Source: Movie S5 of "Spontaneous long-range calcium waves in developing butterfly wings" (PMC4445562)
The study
The authors image the living hindwing of early pupae of the blue pansy butterfly, Junonia orithya, to ask whether calcium signalling could have a part in the development of wing scales and colour patterns. The forewing is curled up soon after pupation, the exposed hindwing is loaded with a calcium dye for about an hour, washed and laid on a cover glass.

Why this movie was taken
It is the close-up view, at the level of single epithelial cells, in a wing with no damage or drug treatment described. The dye is Fluo-4 AM or Fluo-8 AM (which one is not stated), brighter when calcium rises, shown in pseudocolour from dark blue (low) to red (high). The paper says the rod-like structures inside cells are probably mitochondria. Single panel, confocal; printed clock from 0:00 to 2:59 over 163 frames, so about 1.1 s apart if evenly spaced (the methods give 10 s for general recordings). Scale bar 10 µm. The exact wing region is not stated.

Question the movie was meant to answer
How does the calcium signal in individual wing cells and their neighbours behave over time, if it changes at all?

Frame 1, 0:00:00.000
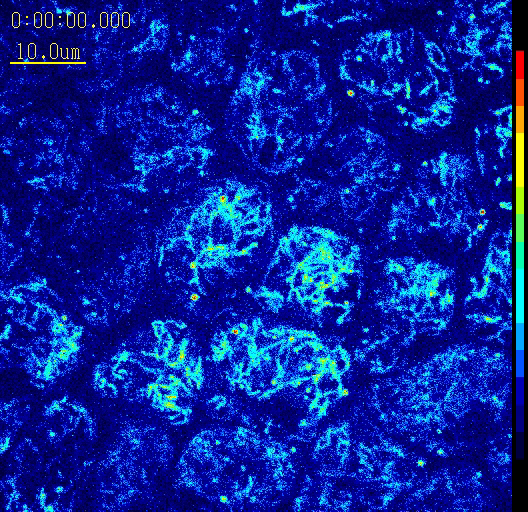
This is the living hindwing epithelium of an early pupa, a sheet whose cells will build the cuticle of the adult wing, some of them becoming scale precursors. In animal epithelia generally, cells keep cytosolic calcium low by pumping it out or into the endoplasmic reticulum. They raise it briefly by opening store or membrane channels, while mitochondria take up part of the load, and gap junctions can pass the signal to neighbours. The recording asks whether undamaged, undrugged wing cells do any of this spontaneously, alone or together.

At the start most cells look quiet: their cytoplasm gives at most a faint, grainy Fluo signal, and none is filled by a strong, cell-wide rise. The signal lies mainly in threads and short rods, probably mitochondria as the authors suggest; a mitochondrial dye shows many of them at the surface of this species' early pupal wing epithelium (PMC3931798). They curve through cell bodies roughly 10–18 µm across and leave darker areas that may be nuclei or other organelles. A cluster of cells in the middle of the field has brighter networks than most neighbours. These cells may hold more mitochondrial calcium, but AM dyes can also become trapped in organelles, and uneven loading or focal depth could produce the same mosaic. The small, intense puncta could be dye-filled vesicles. Only change over time can separate signalling from these static differences.

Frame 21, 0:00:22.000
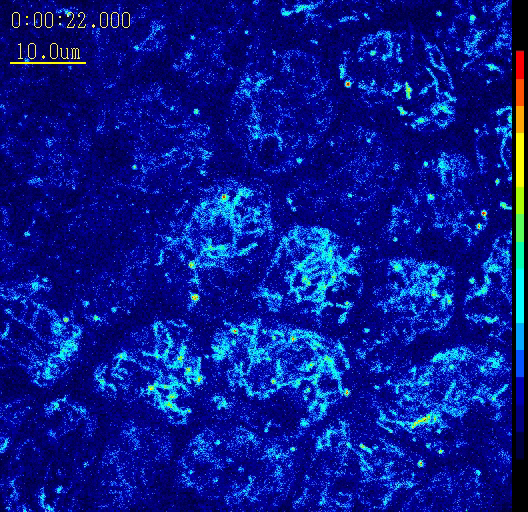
One wing cell has begun a spontaneous calcium rise of its own, apparently concentrated in its mitochondria. This large cell, beside the bright cluster, held only diffuse, weak signal until about 14 s. From 15 s threads along its margin light up, making half of their gain within about a second, and by 22 s they are stronger and more extensive, most intensely at the edge facing an adjoining dim cell outside the cluster. Its outline and the surrounding networks stay in place, so refocusing alone is unlikely. Probably calcium released from the endoplasmic reticulum or entering through the membrane is being taken up by nearby mitochondria; a brief cytosolic rise could have been missed, since the space between the threads brightens much less.

The bright neighbours have not joined in, but 7 s is too short to exclude a spreading wave: slow calcium waves in fly wing discs advance at only about 0.8 µm/s (PMC4980486), so crossing one such cell could take over ten seconds. A short rod newly bright in the adjoining cell at 22 s could be a first local response. Many other cells fade slightly, probably through bleaching or dye loss, which makes this cell's rise stand out as real signalling.

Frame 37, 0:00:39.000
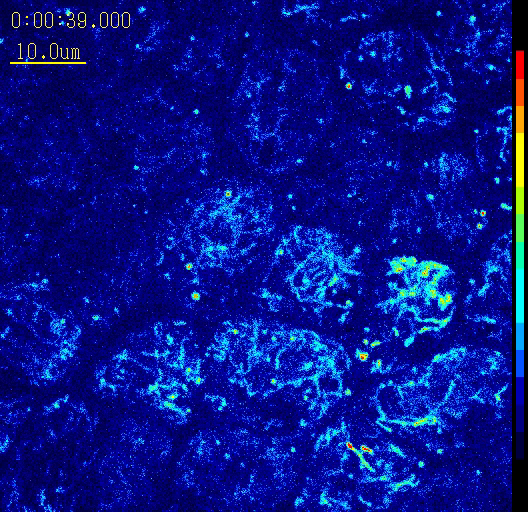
The calcium rise is no longer confined to one wing cell: two cells next to the first responder have followed it in turn. The short rod seen at 22 s led into a fuller response in the cell on one side, where rods near its edge strengthen by 25 s and reach the top of the scale by about 25–31 s. On the other side, a smaller cell starts to brighten at about 30 s, is strong by 34 s and is still high at 39 s; bodies in the gap between it and the first cell light up with it.

The signal may therefore be spreading from cell to cell, although the large neighbour in the bright cluster has so far only faded. The three onsets, at about 15, 23 and 30 s in cells whose centres lie some 12–13 µm from the first, imply roughly 1 µm/s. That matches the slow waves of fly wing discs, about 0.8 µm/s and dependent on gap junctions (PMC4980486), better than the 15 µm/s or more reported in other disc preparations (PMC5317010). A messenger passing through gap junctions or a released signal could be the relay, but independent firing remains possible. The rods stay bright for ten seconds or more while the space between them stays dim, consistent with mitochondria holding calcium after uptake.

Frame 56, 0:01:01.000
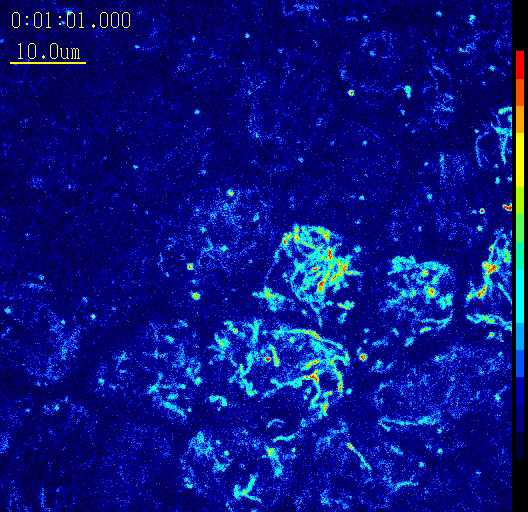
A second, wider tier of calcium rises recruits cells around the earlier responders, about 20 s after the small one fired. At the field edge, the cell beyond the small responder and another edge cell past it brighten together at 51 s. The cell below the cluster follows at about 52 s, and two cells of the central cluster, including the large one that had only faded until now, at about 53 s.

The near-synchrony of these last three need not mean a fast wave between them: their centres all lie 22–30 µm from the first responder, so one slow front reaching them from that side at under 1 µm/s would light them almost together. The edge cell next to the small responder fits less well, since it is as close as cells that fired 20–30 s earlier; a different threshold, a shared extracellular trigger or independent firing could explain it. Other cluster cells have not yet responded.

In each cell the threads jump within a few seconds and then keep strengthening until about 61 s, suggesting continued uptake. The space between them brightens far less and in step with them, so no separate earlier cytosolic rise is resolved. The first responder is back near its starting level, while the small cell, which fired 15 s later, is still about halfway down; mitochondria probably release calcium over tens of seconds.

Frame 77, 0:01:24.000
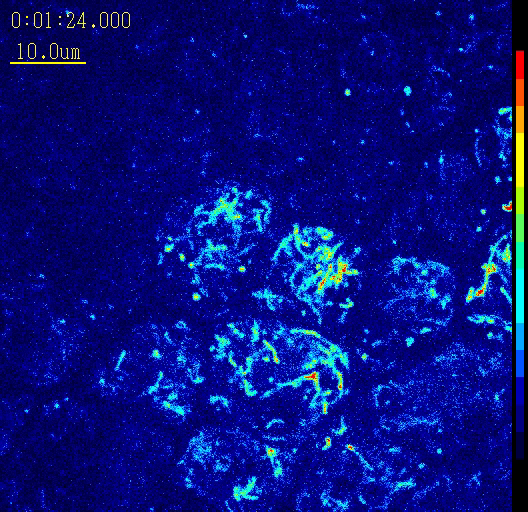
The calcium activity has now reached the next two wing cells, both on the far side of the cluster from the first responder, and again almost together. The uppermost cluster cell had only faint, grainy signal until 68 s. At about 70 s its mitochondria-like threads and several bodies along its margin begin to brighten, and the threads strengthen further to 84 s, more slowly than in earlier responders. In the same seconds the cell beyond the large cluster cell brightens a single straight rod and, more weakly, threads along its lower edge. A rod merely drifting into focus would not explain that shared timing.

Each follows its nearest bright neighbour by about 17 s over 13–17 µm, again 0.8–1 µm/s. A slow front advancing away from the first responder would do this, perhaps as each cell regenerates the signal after a delay; a different threshold or independent firing remains possible.

Behind this front, the first responder shows a faint second rise at about 80–84 s, some 67 s after its first. The second-tier cells fade only slightly, while the small early responder keeps declining, consistent with slow mitochondrial release. Much of the surrounding sheet stays quiet.

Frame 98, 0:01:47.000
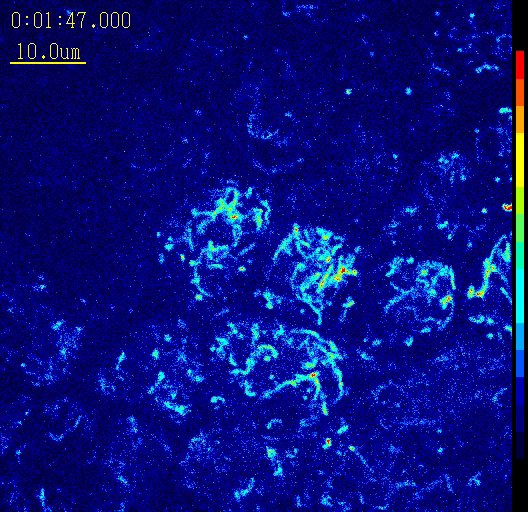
The calcium activity has broadened into many weaker responses in the outer cells, and a cell that had already fired strongly fires again. On the far side of the cluster, the outermost cell begins at about 88 s and two cells below it at about 90 s, 15–20 s after the cell that separates them from the cluster and some 15 µm farther on. That continues, at about the same pace, the outward order seen since the first responder. Another cell above the cluster develops a crescent of threads by 94–104 s.

Behind this front a second round seems to be under way. Two cells above the small early responder brighten from about 85 s, and that responder, fading until 92 s, rises from about 94 s with a strong rod at its margin. This comes 64 s after its first rise and about 12 s after the first responder's faint second one, much like the 15 s delay of the first round. Wing cells can therefore be re-excited within about a minute, perhaps once stores have refilled; wounded wings of this species also show calcium spikes at roughly 1 min intervals (PMC11856899). Two rises are too few to establish a rhythm.

One repeated, irregular wave or several local sources could produce this. The main cluster's mitochondria-like networks stay bright, about 50 s after some lit up, consistent with prolonged calcium retention. The quietest part of the sheet still shows no clear response.

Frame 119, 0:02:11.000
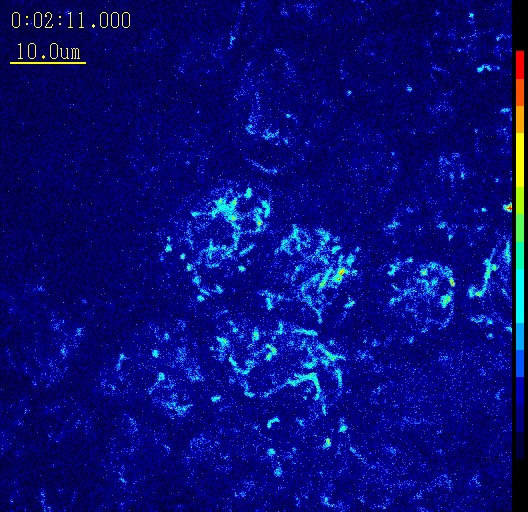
The wing cells are in a recovery phase: no cell fires strongly in these 24 s, and most that had responded lose signal together. The main cluster's mitochondria-like networks decline gradually, their hottest segments dropping to mid-scale while the threads stay largely in place. The weaker outer responders on the side away from the first responder fade too. Most strong rises made half of their gain in about 1–5 s and nearly all of it in 8–12 s, whereas the first cluster cells to fire take about 25–45 s to lose half of it. This asymmetry fits rapid mitochondrial uptake, then slow export followed by pumping into stores or out of the cell. Isolated puncta in quiet parts of the sheet dim as well, so bleaching or a slight focal change probably adds to so shared a fall, and the true release rate cannot be read from it.

The fading is not universal. The cell above the cluster keeps its crescent, and faint threads beyond it become clearer from about 123 s. Below the large lower cell, a short curved rod also strengthens by 119–123 s and stays bright. These may be weak, local calcium rises, though a slight focal shift could also reveal such threads. Neither spreads to neighbouring cells.

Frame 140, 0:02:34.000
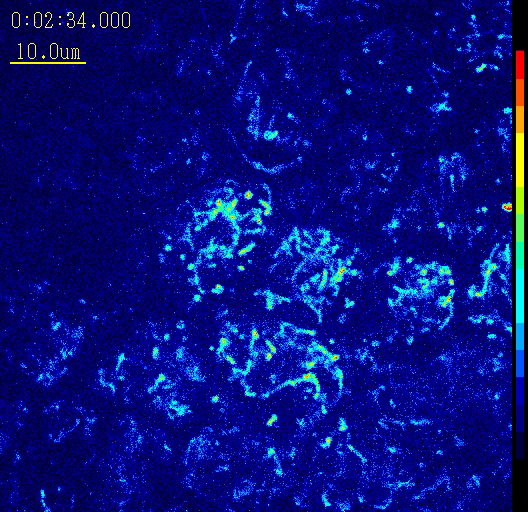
The wing cells reverse their decline: mitochondria-like networks brighten again over most of the sheet, but slowly and without the cell-by-cell jumps seen before. In the large lower cell, threads start to strengthen by about 138–142 s and their hottest segments return to the upper scale by 146–154 s. The uppermost cluster cell and the small early responder gain most, from about 130 s; the outer cells away from the first responder also gain signal, and the cell above the cluster extends its crescent into a longer arc. The space between threads changes far less, and the quietest part of the sheet hardly changes before about 147 s.

A modest, sustained calcium entry or release, unequal between cells and followed by mitochondrial uptake, could produce this. However, isolated puncta brighten too and faint threads sharpen in some dim cells, so a slight focal shift is a serious alternative. Bleaching cannot reverse, so it cannot explain this rise; it may still have contributed to the earlier shared fall, which might itself have been partly focal. No ordered wave or abrupt single-cell rise is evident.

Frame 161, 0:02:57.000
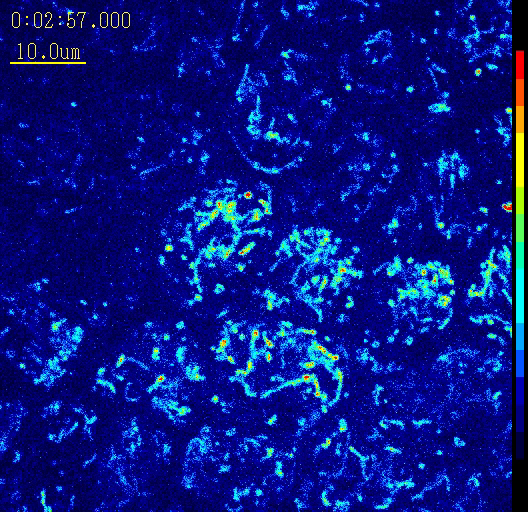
The shared slow rise continues and now reaches almost every wing cell in view, but no cell fires abruptly. The outermost cell on the side away from the first responder shows it best: its grainy network is faint until about 162 s, clearer by 166 s, and fuller through 173-177 s. Its neighbour's short rods strengthen over the same period, with no clear order between them. The main cluster's mitochondria-like threads also gain signal while the space between them stays dim, which would fit a modest sustained calcium supply taken up by mitochondria.

However, isolated puncta intensify in parallel, much of the gain comes nearly everywhere within about 166–171 s, and fine threads emerge even in the quietest part of the sheet by 177 s. The cells gain unequally, which argues against a plain change in detection, but so common a timing keeps a focal shift likely. This phase is therefore weaker evidence for signalling than the earlier rises. Those staggered, cell-specific onsets remain the best evidence that undamaged wing cells change their calcium without any applied stimulus, and their outward order over about 75 s suggests that they are coupled, though by what means remains unresolved.

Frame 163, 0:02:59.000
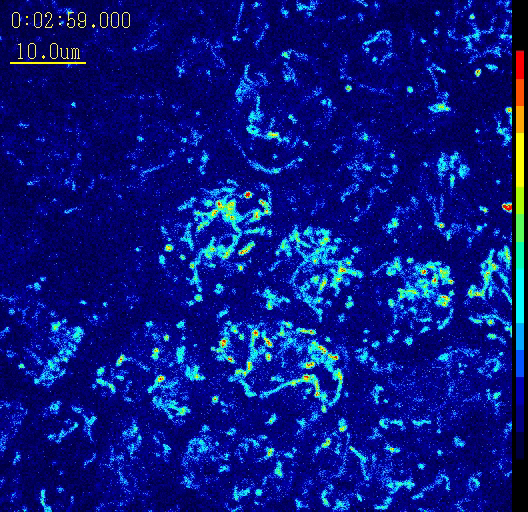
The wing cells hold their calcium steady over these last two seconds: no cell starts or ends a response, and the small differences along the threads are no larger than frame-to-frame flicker. The large lower cell keeps its mitochondria-like threads and hottest segments, and the cell above the cluster keeps its arc, while the space between threads stays dim. The slow shared rise took tens of seconds, so this interval is too short to show whether it has levelled off.

The recording ends with many cells still carrying signal in these organelles, as expected if mitochondria retain calcium, though dye trapped there would also favour them. Over three minutes, cells first rose in an order that broadly follows their distance from the first responder, at roughly 0.7 µm/s, and two of the early cells rose a second time about a minute later. That supports a slow, irregular calcium wave with recurrent activity in undamaged wing epithelium. This movie cannot show whether gap junctions or a released messenger carries it, rule out independent timing in some cells, or show whether it affects scale development. Nor can it exclude that handling or the dye itself triggered the activity: calcium-chelating dyes induce spikes in some neurons (PMC2835761).

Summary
The early pupal hindwing epithelium is a sheet of cells whose calcium signal, reported by Fluo dye, lies mostly in threads and rods, probably mitochondria. Cells generally raise cytosolic calcium through store or membrane channels, and mitochondria buffer part of it. At 0:00 a central cluster was brightest; most cells then faded while one cell rose at 0:15 and two neighbours followed at 0:23 and 0:30. Further tiers joined at 0:51–0:53 (two edge cells, the cell below the cluster and two cluster cells), about 1:10 (two cells on the far side of the cluster) and 1:28–1:31 (outer cells beyond them). First onsets broadly followed distance from the first responder, at about 0.7 µm/s. The first responder and its small neighbour rose again about 65 s after their first rises, the former faintly. Signal fell broadly at about 1:47–2:11, then rose slowly across nearly the whole sheet from about 2:10–2:20 to 2:59. Strong rises were mostly nearly complete in 8–12 s and the first cells to fire took about 15–45 s to lose half, which fits mitochondrial uptake followed by slow release. Bleaching may contribute to the falls, and a focal shift to the late shared rise.

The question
The movie answers mostly. Individual cells change their calcium signal over seconds, with neither damage nor drug described, and their neighbours tend to follow: activity crossed the field from one side to the other in about 75 s, in steps of roughly 15–20 s between tiers. That fits a slow, irregular wave, close to the 0.8 µm/s of fly wing discs (PMC4980486) and of the same order as the roughly 1.6 µm/s wave in the authors' wider view of a wing (Movie S4). Some cells fit poorly: one edge cell and the cells above the small responder fired late for their distance, and the quietest region never clearly joined. The movie does not show what couples the cells, and no cytosolic rise was resolved before the organelle signal at about one image per second. The shared rise from about 2:18 to 2:59 is weaker evidence, because puncta and quiet regions brightened too.

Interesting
1. Threads in the upper cluster cell and large lower cell look more beaded at 2:34–2:59 than at 0:00. Mitochondria may be fragmenting after calcium loading or light stress. Confidence is low to moderate, since focus or uneven calcium could mimic this. Test with a calcium-independent mitochondrial marker, z-stacks and varied laser dose.

2. Rods within one cell differ greatly: at 0:39 a few reach the top of the scale beside dim ones. Mitochondria near release or entry sites may take up more calcium. The difference is clear, its cause uncertain. Test with endoplasmic reticulum and mitochondrial markers, a ratiometric mitochondrial sensor and uniporter inhibition.

3. The first two strong responders lost half of their rise in 16–20 s and rose again after about 65 s, while the upper cluster cell and its edge neighbour took about 40–45 s and showed no clear second burst. Cells may differ in calcium clearance, perhaps by fate, and slow clearance might delay re-excitation. The difference is moderately sure, the links speculative. Test by tracking imaged cells to scale or non-scale identity, with longer recordings and exchanger inhibitors.

